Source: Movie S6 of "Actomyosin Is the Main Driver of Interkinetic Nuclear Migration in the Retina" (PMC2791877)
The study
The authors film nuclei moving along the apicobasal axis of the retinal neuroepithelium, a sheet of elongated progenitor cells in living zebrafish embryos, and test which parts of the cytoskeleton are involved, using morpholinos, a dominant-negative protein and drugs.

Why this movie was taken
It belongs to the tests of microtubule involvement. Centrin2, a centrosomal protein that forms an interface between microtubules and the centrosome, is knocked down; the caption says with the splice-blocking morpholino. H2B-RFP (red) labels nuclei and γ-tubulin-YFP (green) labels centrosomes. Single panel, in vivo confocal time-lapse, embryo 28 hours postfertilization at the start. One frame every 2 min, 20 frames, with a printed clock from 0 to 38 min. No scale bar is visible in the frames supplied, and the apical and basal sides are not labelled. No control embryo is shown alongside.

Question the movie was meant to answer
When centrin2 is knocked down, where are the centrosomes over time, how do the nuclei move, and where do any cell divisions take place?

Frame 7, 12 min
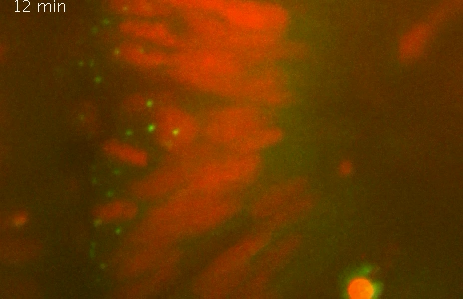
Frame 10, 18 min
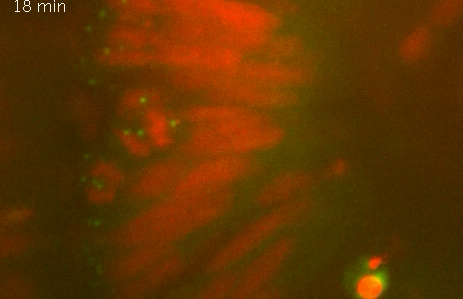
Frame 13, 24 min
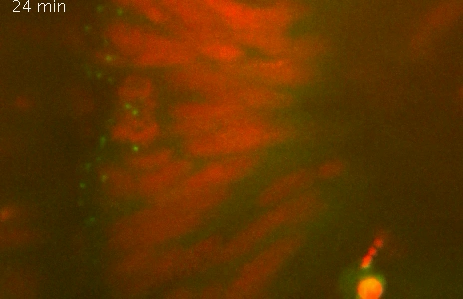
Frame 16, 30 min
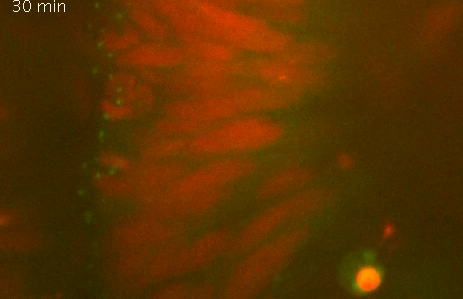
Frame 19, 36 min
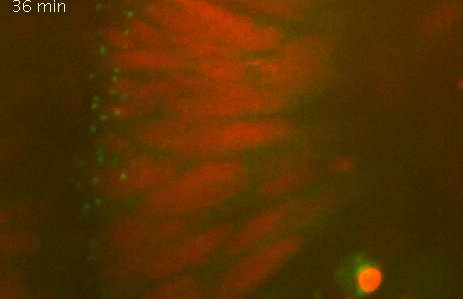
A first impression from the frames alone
An assembled metaphase figure travels apically as a unit before anaphase. Seen: the chromatin becomes a plate between two puncta by 18 min while still behind the apical divisions. Plate and puncta then shift apically together until about 26-28 min, when sisters separate at the apical side; the apical row itself does not shift correspondingly. Known: interkinetic migration normally brings the nucleus apically in G2, before the plate forms. Inference: part of the apical journey can take place during mitosis, when no intact nucleus is available to be pulled by interphase microtubules, which favours cortical rounding, actomyosin or neighbours pushing. A single cell without a control cannot assign this to knockdown.

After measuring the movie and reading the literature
One dividing cell's spindle travels toward apical side
In one of six divisions examined, a cell in a centrin2-knockdown zebrafish retina formed its division spindle below the surface and the spindle then moved about 7 micrometres to the apical side before the chromosomes separated; the cause was not tested.

Progenitors of the retinal sheet divide at its apical surface, and the usual order is that the nucleus arrives in G2 and then breaks down. In 1 of 6 divisions examined the order looks different. The tests that would explain it (volume imaging, membrane, envelope and myosin markers, inhibition after plate formation, a matched control) cannot be run on these files.

What is seen is one cell in one plane. The midpoint of its two spindle poles moves apically by 51.5 pixels from 16 to 28 minutes, about 8 micrometres at 0.7 micrometres per minute; from 18 minutes it is about 6.6 micrometres (scale from Fig 4C). Neighbouring tissue shifts 5 pixels at most and the apical row 1-2 pixels the other way. Pole spacing stays at 28-37 pixels until sisters part at 28 minutes.

Some measurements go against the first wording. Nearly half the travel falls in 16-20 minutes, while the pole axis turns from along the cell to across it, so this is no rigid unit. The chromatin is ragged to 22 minutes. The segmented chromatin centroid moves only 10 pixels from 20 to 26 minutes when the poles move 23, although the profile edges agree with the poles. A centrosome of the neighbouring daughter also moves apically beside it, which could be its normal return or a shared local movement.

With weaker, hand-made links, the centrosome pair first moved 6-9 micrometres basally to the rounding nucleus between 4 and 12 minutes.

The other divisions do not repeat it: two in control S4, one in control S1, one in centrin2 morphant S8, and one more here, which moved 8-10 pixels. Sampling in S4 and S8 is coarse. So the event cannot be assigned to knockdown or called a habit of this tissue.

Cause is untested. Rounding by cortical actomyosin is plausible from other work; space left by the earlier division may help. The lack of an intact nucleus argues only against pulling on the nucleus, because spindle microtubules persist in these morphants.

Fig 4C prints frames with this cell but its arrows follow another division, and the text does not mention it. The paper says nuclei have reached the apical surface at metaphase. The nearest paper opened, on the fly wing disc, ties apical movement to mitotic rounding and describes zebrafish as moving in G2. What remains new is one visible travelling spindle in a zebrafish retina. A chick study that could be a closer precedent was not readable. I rate it a new case of a known kind.

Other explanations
1) Tilt or focal movement of an oblique cell (12%): against, both poles are detected in every frame from 16 to 28 min and neighbours do not shift alike; for, single plane, and the axis turn shows 3D rotation is possible.
2) Tissue drift (under 3%): neighbours move at most 5 px.
3) Pole or cell mix-up with the mitotic-looking cell just above (8%): for, hand linking, and chromatin centroid moving less than the poles at 20-26 min; against, red kymograph band and profile edges slope with the poles.
4) Cell already rounded and touching the surface at 18 min, spindle re-centring inside it (15%): against, depth 10.6 um against a rounded nucleus about 6.6 um across, with a sister of the earlier division lying apical to it; for, no membrane label.
5) Passive movement into space left by the earlier apical division (25%, as contributor): its daughters part at 14 min and the spindle moves from 16-18 min; timing only.
6) Effect of centrin2 loss (15%): the one S8 morphant division does not show it at this size, but the sample is far too small either way.

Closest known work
Nearest opened: PMC7342018, Drosophila wing disc. Apical nuclear movement coincides with mitotic rounding and cortical myosin, starts 14-18 min before final metaphase and needs Rho kinase. It cites Meyer 2011 (not opened) for similar timing in Nematostella and says zebrafish neuroepithelia move in G2, before rounding. Same: late apical travel tied to mitosis. Left as new: in a zebrafish retinal cell, poles are visible and a bipolar spindle turns and travels; n = 1.
PMC2791877 (source, opened): G2 movement, actomyosin-driven.
PMC4309187 (opened): review; nucleus is sent to the endfoot centrosome. No travelling spindle in the passages read.
PMC5931692 (opening in search only): M-phase soma rounds by actomyosin within 10 um of the surface.
Spear and Erickson 2012 (chick, two-step movement): not found in the open collection, related review unavailable. From memory it may describe centrosomes meeting the nucleus away from the surface; an unchecked lead that could remove most of the novelty.

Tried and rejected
Tissue drift (six tiles, rim): too small. Splice or jump: none. Focus loss: both poles stay detected. Chromatin centroids at 14 and 28 min dropped (neighbouring nucleus; one sister). Segmentation axis angle not used (contaminated by the cell above). Row-averaged apical edge not used: in the rows through the cell it moves 125 to 103 px, most likely because the mitotic cells themselves arrive there, but a local change of the tissue edge is not fully excluded. Posterior sister's centrosome of the earlier division also moves about 30 px apically beside the spindle from 18 to 28 min; read as its normal return after division, though it also fits a local apical movement shared by both cells. S15 and S7 gave no scored division. Rejected: that the motion excludes microtubules.

